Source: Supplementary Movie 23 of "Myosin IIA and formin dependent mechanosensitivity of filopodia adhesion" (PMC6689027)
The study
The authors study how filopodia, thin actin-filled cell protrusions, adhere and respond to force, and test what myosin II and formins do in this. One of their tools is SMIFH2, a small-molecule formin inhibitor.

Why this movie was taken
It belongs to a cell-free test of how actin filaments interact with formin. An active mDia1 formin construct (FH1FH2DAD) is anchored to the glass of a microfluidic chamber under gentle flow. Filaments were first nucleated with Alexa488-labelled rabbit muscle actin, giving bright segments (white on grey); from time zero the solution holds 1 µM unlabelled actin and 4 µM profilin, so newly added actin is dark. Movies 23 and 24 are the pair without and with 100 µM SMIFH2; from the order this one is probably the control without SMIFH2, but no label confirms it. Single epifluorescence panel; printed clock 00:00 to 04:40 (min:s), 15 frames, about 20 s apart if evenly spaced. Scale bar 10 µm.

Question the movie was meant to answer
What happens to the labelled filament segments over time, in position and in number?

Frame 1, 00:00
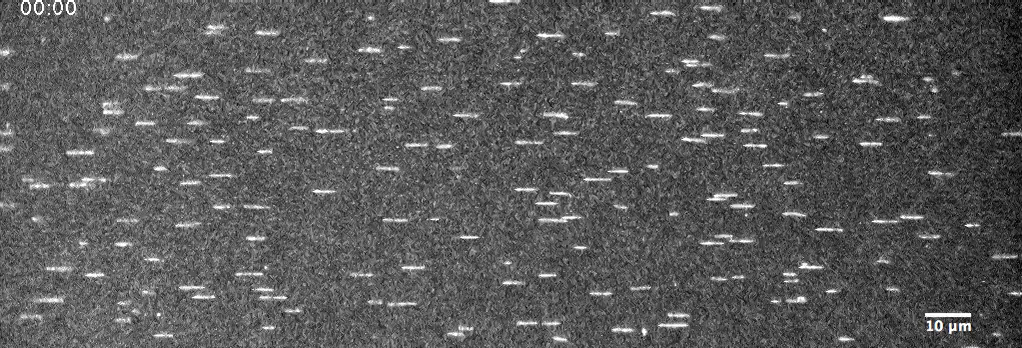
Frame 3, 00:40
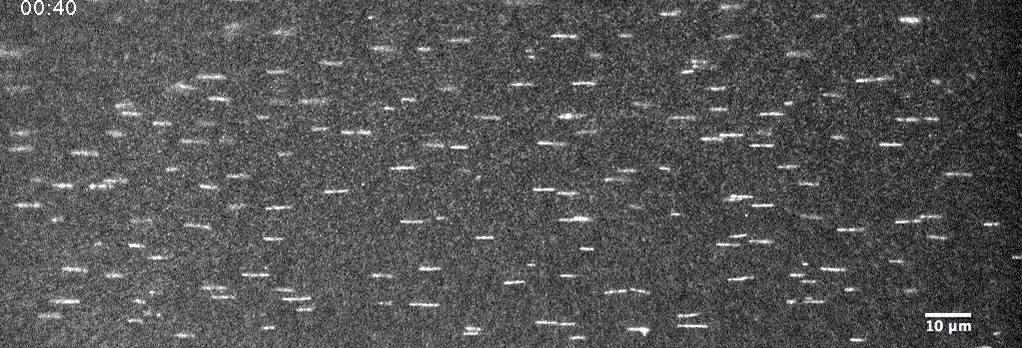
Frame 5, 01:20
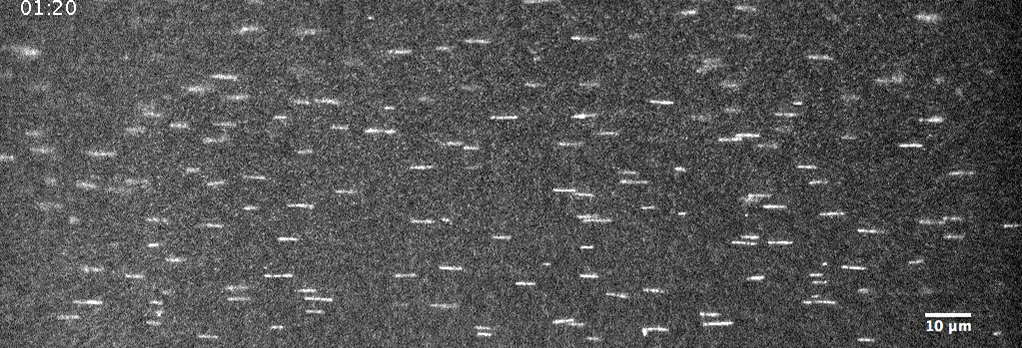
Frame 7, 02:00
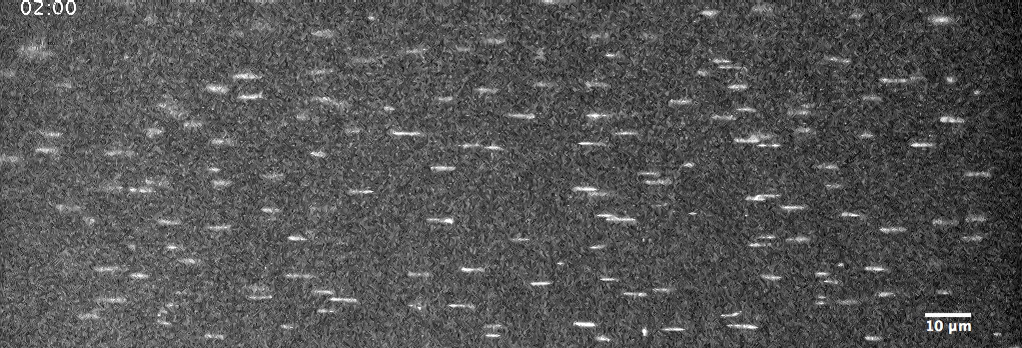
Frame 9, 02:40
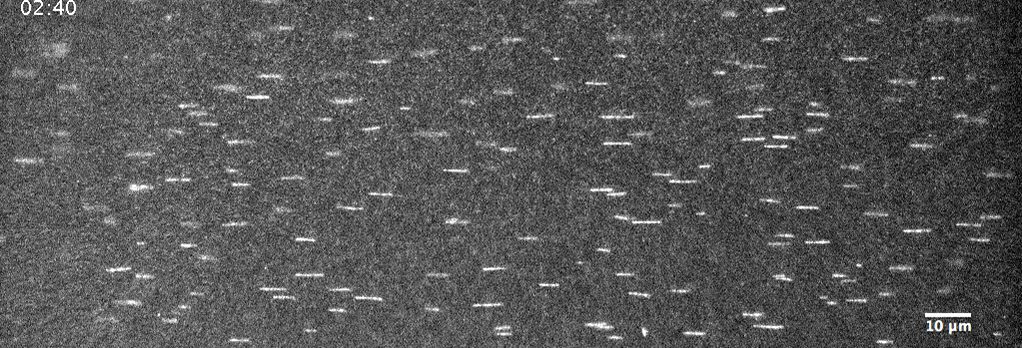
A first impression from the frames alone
One mDia1-bound filament appears to grow slowly, stop for about 80 s, then resume at a higher, steady rate. Seen in frames (read by eye from the close-up, about ±0.5 µm): the tracer advances about 2.5–3 µm in the first 60 s (roughly 17 subunits/s), keeps nearly the same position from 01:00 to 02:20, then advances about 2–2.5 µm every 20 s to the end (roughly 40–45 subunits/s). Neighbours within about 10 µm keep moving during the arrest and a fixed spot nearby does not move, so it is neither drift nor a change in actin supply. The tracer blurs at 01:20 while arrested, then sharpens, so the labelled part itself was probably not glued to the glass. Inference: had the formin kept inserting actin while the dark stretch was snagged, roughly 5–9 µm of slack should have been released in a jump on resumption; instead the restart is smooth, with the first step no larger than the later ones. This favours a reversible arrest of assembly at the formin, followed by a different rate: for example a closed FH2 state, surface contact blocking FH1 arms, or torsional strain in an anchored formin relieved by rotation. A reversible switch would make single-rate averages misleading, and a SMIFH2 effect could lie in time spent paused rather than in speed.

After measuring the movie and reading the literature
Some formin-grown actin filaments stall, then resume growing
In one movie, 10 of 138 actin filaments growing from surface-anchored formin stopped for one to two minutes and most then resumed without a catch-up jump, so growth itself probably stopped; an earlier paper using this assay already mentions such stalls and left those filaments out.

What cannot be tested here comes first: neither the formin nor its contact with the glass is visible, so the cause of these stalls is open.

A formin fixed to the glass holds the growing end of each filament. New dark actin is inserted there and pushes an older bright segment downstream, so the segment's position reads out growth. The segment picked by the reader does what was described: 2.78 µm in the first minute, net -0.02 µm from 01:00 to 02:20, then about 2.5 µm every 20 s after a first step of 1.74 µm. Its length is constant, its row continuous, and neighbours travel 27-42 px meanwhile. Drift, supply and exchange of filaments do not explain it.

It is not unique. In Movie 23, 10 of 138 moving filaments show 11 stalls of a minute or more; 8 resume, one has barely moved when the movie ends, one is cut off, and one vanishes. In Movie 24, with SMIFH2, 6 of 79 show 7 stalls, of which 5 resume. The tracking reproduces the paper's mean rates. Whether SMIFH2 changes stalling depends on whether nearly immobile tracers are counted (p from 1.0 to 0.06), so that is left open.

The reader's key inference holds in these movies. Had the formin kept working behind a snag, the segment should have leapt at least 29 px on release. First steps after stalls in Movie 23 never exceed 11.2 px, and a search that recovered 18 of 20 simulated jumps found none after a stall. Assembly therefore most likely stopped at the anchored end.

Contact with the glass near the formin is my favoured cause, at about even odds. The target and one other filament lie unusually still sideways, but 6 of 8 stalled filaments measured fluctuate like moving ones, and still windows in general are no quieter. Capping protein gives the same trace on anchored mDia1; the one lost filament fits it, the quick resumptions fit it less. Blocked rotation slows mDia1 and remains possible. A change to a different rate is not supported: another clear case has equal rates before and after.

The paper, Fig. 7, the supplements and the earlier Fig. S7 in the review file report rates and survival, not stalls. An earlier paper with the matching assay says that anchored-formin filaments that "appeared to stall" were excluded (PMC5969902). The event is thus a known nuisance; the count, the resumption and the missing slack are what is left as new. Fast imaging with labelled formin and freely rotating anchors would decide the cause.

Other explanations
1. Capping protein contamination: about 15%. It arrests anchored mDia1 filaments, which then either detach or resume (PMC4660058). For: one of 11 stalled filaments vanished. Against: 8 of 11 resumed within 60-120 s, whereas that paper gives resumption at 1.8e-3 per s and 30% of filaments in its free-end set-up (rates for the other order of binding, 6.2e-3 per s, are faster).
2. Torsional lock without glass contact: about 13%. Rotational constraint slows mDia1 (PMC5698482), but as a steady slow rate, without profilin.
3. Intrinsic long closed FH2 state: about 12%. Unanchored mDia1 without capping protein grew with no appreciable pauses at most ends (PMC4660045).
4. Snag downstream with continued growth: about 7%. Needs a jump of at least 29 px; none seen. Slow loss of slack is not excluded.
5. Exchange, drift, repeated frames, supply: about 3%.
Photodamage is unlikely, since growth resumes (inference).

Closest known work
PMC5969902 (opened), nearest: matching assay, anchored mDia1(FH1-FH2-DAD), labelled tracer pushed by unlabelled actin, low flow. Methods exclude filaments that "sometimes seemed to stick to the surface or, in the case of experiments with anchored formins, appeared to stall". Left as new: a count, the resumption (8 of 11) and the missing catch-up jump; I read passages, not the whole paper or its videos.
PMC4660058 (opened): same stop-and-resume trace caused by added capping protein.
PMC4660045 (opened): mDia1 ends pause with capping protein; otherwise mostly constant growth, occasional stops, perhaps photodamage.
PMC5698482 (opened): rotational constraint slows anchored mDia1; steady rate, no profilin.
PMC11117073 (abstract only): IQGAP1 pauses elongation; not added here.

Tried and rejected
My first draft said no stalled filament was lost: wrong, 1 of 11 vanished.
My first draft also rejected a SMIFH2 effect on stalling. That depends on the filter: moving tracks only, 10/138 against 6/79 (p 1.0); with tracks that moved 6-25 px, 10/138 against 10/83 (p 0.24); with never-moving tracks, 12/140 against 15/88 (p 0.06), though Movie 24 is longer and at least one of those is a compact spot, not a filament. Left open: one movie per condition.
Catch-up jumps missed by the tracker: none found by a search that recovered 18 of 20 injected. Synchronous cause: at most 5 paused tracks in any frame of Movie 23. Low jitter as proof of gluing: fails in 6 of 8.

